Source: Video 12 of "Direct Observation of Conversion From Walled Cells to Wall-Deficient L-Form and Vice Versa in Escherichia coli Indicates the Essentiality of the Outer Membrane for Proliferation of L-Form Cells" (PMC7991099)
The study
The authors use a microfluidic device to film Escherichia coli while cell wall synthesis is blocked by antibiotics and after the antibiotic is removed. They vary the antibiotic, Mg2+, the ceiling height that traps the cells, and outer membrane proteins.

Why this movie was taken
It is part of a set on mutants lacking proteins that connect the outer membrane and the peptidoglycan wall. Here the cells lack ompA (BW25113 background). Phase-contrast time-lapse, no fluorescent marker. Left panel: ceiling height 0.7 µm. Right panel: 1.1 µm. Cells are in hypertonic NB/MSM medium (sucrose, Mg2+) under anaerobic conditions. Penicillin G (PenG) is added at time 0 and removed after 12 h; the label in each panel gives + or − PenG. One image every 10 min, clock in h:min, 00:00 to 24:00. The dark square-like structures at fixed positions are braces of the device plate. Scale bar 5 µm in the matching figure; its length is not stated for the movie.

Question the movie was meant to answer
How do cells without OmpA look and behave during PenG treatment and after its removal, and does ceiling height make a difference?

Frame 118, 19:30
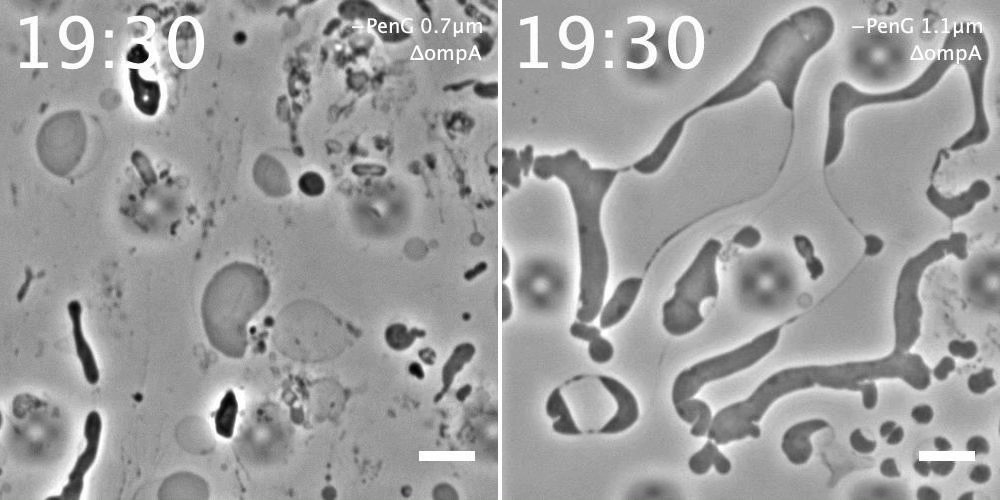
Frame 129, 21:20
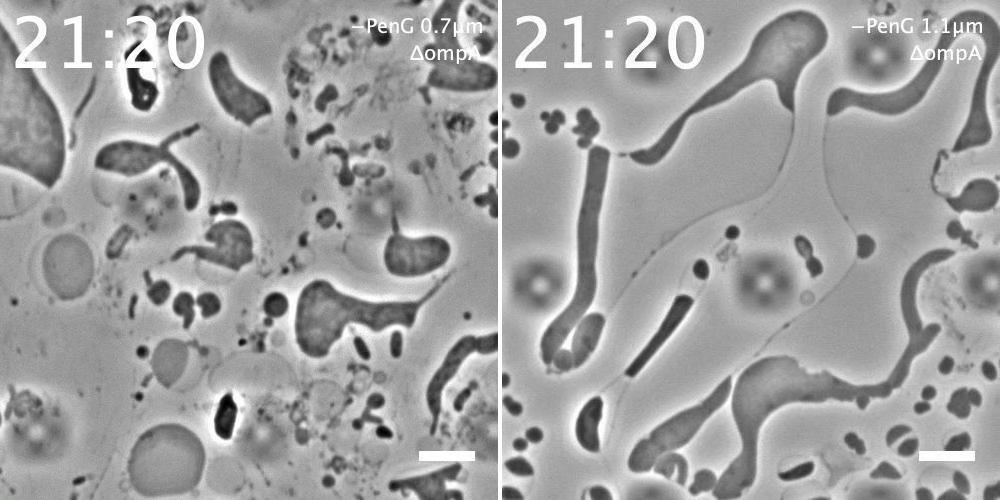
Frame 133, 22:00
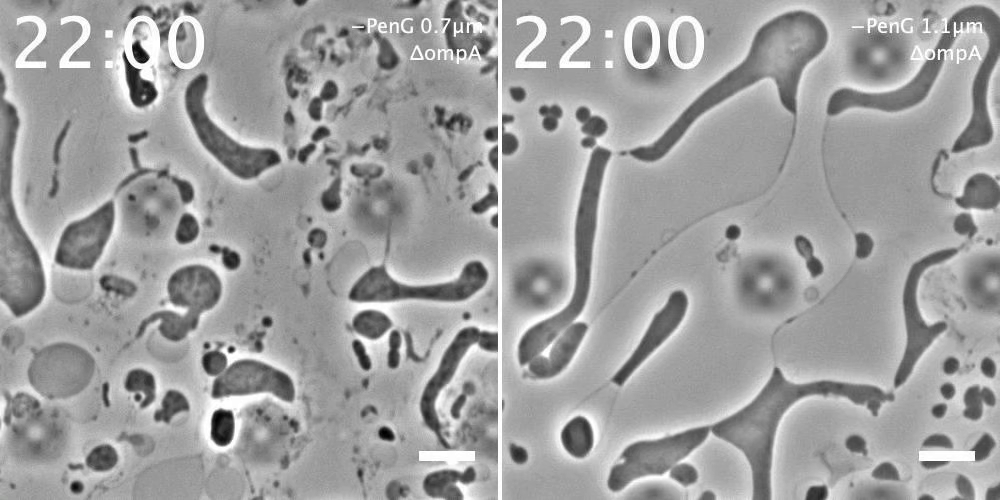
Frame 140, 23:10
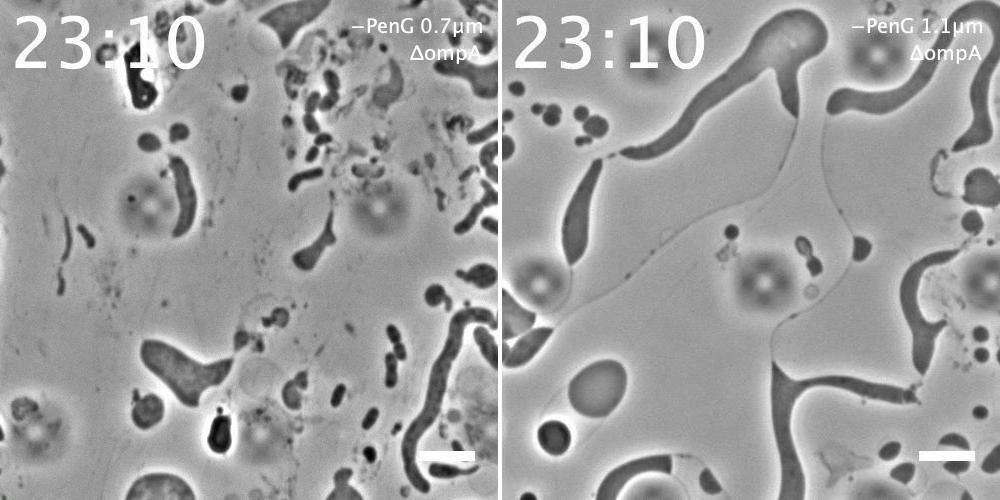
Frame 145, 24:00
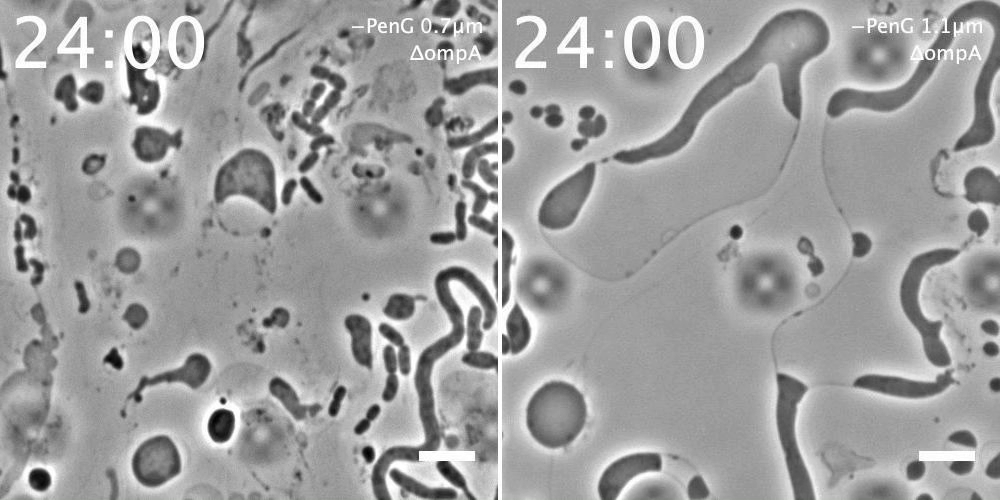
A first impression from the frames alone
The 'strands' between cytoplasmic bodies may be the free edge of one giant shared outer-membrane compartment. Seen: from about 19:10 the thin lines are smooth long arcs, not straight chords. They flare out of the upper body's stem, and cytoplasmic bodies are drawn to points where a line meets them. A small dark dome sits on the line beside the brace for hours. Inference: a free tether under tension should be straight between its anchors, whereas a curved line pinned at several points fits the rim of a flat, periplasm-filled sac with cytoplasm at its corners. If so, the 1.1 µm 'network' is one cell with many cytoplasms, and counting dark bodies as cells is wrong. Alternatives are slack tethers, or lines pinned to glass and bent by flow.

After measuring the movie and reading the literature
Thin lines are edges of two swollen cells
The hair-thin lines joining dark bodies look like the rims of two huge clear sacs, each with several pieces of cytoplasm along its edge, rather than strings between cells; the paper already reports cytoplasm dividing inside an intact outer membrane.

What cannot be tested comes first. The movie has no membrane or periplasm marker, so whether the lines are outer membrane, and whether each clear area is one connected fluid space, is inference. The bleaching experiment suggested by the first reader is still needed.

A Gram-negative cell has two membranes, and when wall synthesis is blocked the space between them can swell beyond the cytoplasm. The question was whether the fine lines in the late ΔompA, 1.1 µm panel are strings between cells or the edge of such a space.

They are best read as edges, in 2 of 2 sacs followed. Clear blebs appear from 04:00 on one cell and by 06:20 on a second, and enlarge into the clear areas seen late. In one arm that I could follow, cytoplasm thinned and withdrew along the rim, leaving bare line and the small dome beside the brace.

A brightness test agrees. Seven of seven traces of the lines (three stretches on two sacs) are darker on the sac side, by 8 to 15 grey levels, as are three of three early sacs; three of three free fibres show no difference. That run corrects a sign error of mine in a check for two traces. Background explains perhaps half of one step and a third of another. In the other movies usable bare rims gave about -10, but three tests came out with the opposite sign, one clearly and two probably because dark bodies or halos lay in the way.

The first reader's 'one giant compartment' does not hold: two rims face opposite ways and come from two cells. Bodies at frame 145 number 2 and 5 by eye, but the right sac's far side is hidden in debris and a faint thread once crossed it. Not every dark body is shared: one is cut off, and small oval cells pinch off outside. Curvature is not proof, since the rims are partly concave. Measured rim stretches barely move for hours; sticking to the device is a guess.

Sacs occur in 4 of 4 other movies, several bodies per sac in 3 of 4; wild type in Movie 1 has one crescent each.

The paper already states that in ΔompA, Δpal and lppΔK58 cells at this height the cytoplasm divides while the outer membrane stays intact, with a caution about the small portions. Figure 6C shows these lines unlabelled. Thermosipho is a natural precedent. What is left is a correct labelling of the lines, useful when counting cells, and an unreplicated hint that cytoplasm vacates a fixed rim.

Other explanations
Slack or pinned tethers between cells: about 5%. For: beads, fixed position, real fibres nearby. Against: 3 of 3 fibres give no step, 7 of 7 queried traces do; lines descend from bleb outlines.
Halo, brace background or display as the whole cause of the step: about 3%. For: -7.1 and -3.6 of background at two of seven places, overlapping grey levels away from the lines. Against: five traces have background of at most 1.6 and steps of 8.3-15.3.
Flow-bent lines stuck to glass: about 1% as a full account; bends share no direction. Adhesion at beads is probable but untested and fits a sac rim equally.
One sac rather than two: about 8%; a join out of view or at a neck is not excluded.
Several sealed compartments within a sac: about 20%; the thread in the right sac is the only sign.
Curvature alone, the first reader's argument, does not decide: parts of each rim are concave and need pinning in either model.

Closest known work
Nearest: PMC7991099 (source, opened): same cells and same general conclusion. Left over: that these particular lines are rims, that there are two sacs, and that cytoplasm retracts along a fixed rim.
PMC5487896 (opened): Thermosipho spheroids hold several cytoplasmic cells in one outer-membrane balloon, some bound to its inner surface; natural thermophile, no antibiotic.
PMC10602287 (opened): V. cholerae spheroplasts with a crescent periplasm, engulfed and expelled during recovery; opposite fate.
PMC12132463 (abstract only): Myxococcus divides outer membrane after peptidoglycan; added tethers synchronise them.
PMC7156740 (abstract only): Lpp sets envelope stiffness and periplasm width.

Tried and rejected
Watershed areas leaked and were discarded; hand outlines used, approximate. Absolute grey level was not decisive. A check had a wrong sign for two traces; rerun with automatic sides and a frame 1-2 background check. Right-lower displacement failed. Four other-movie rim tests were unusable, three with the opposite sign; WT PenG was repeated on its bare lower rim and gave -10.3 and -9.4. Bleaching, laser cutting and labelling cannot be done on a recorded phase movie. The one-sac version was rejected.

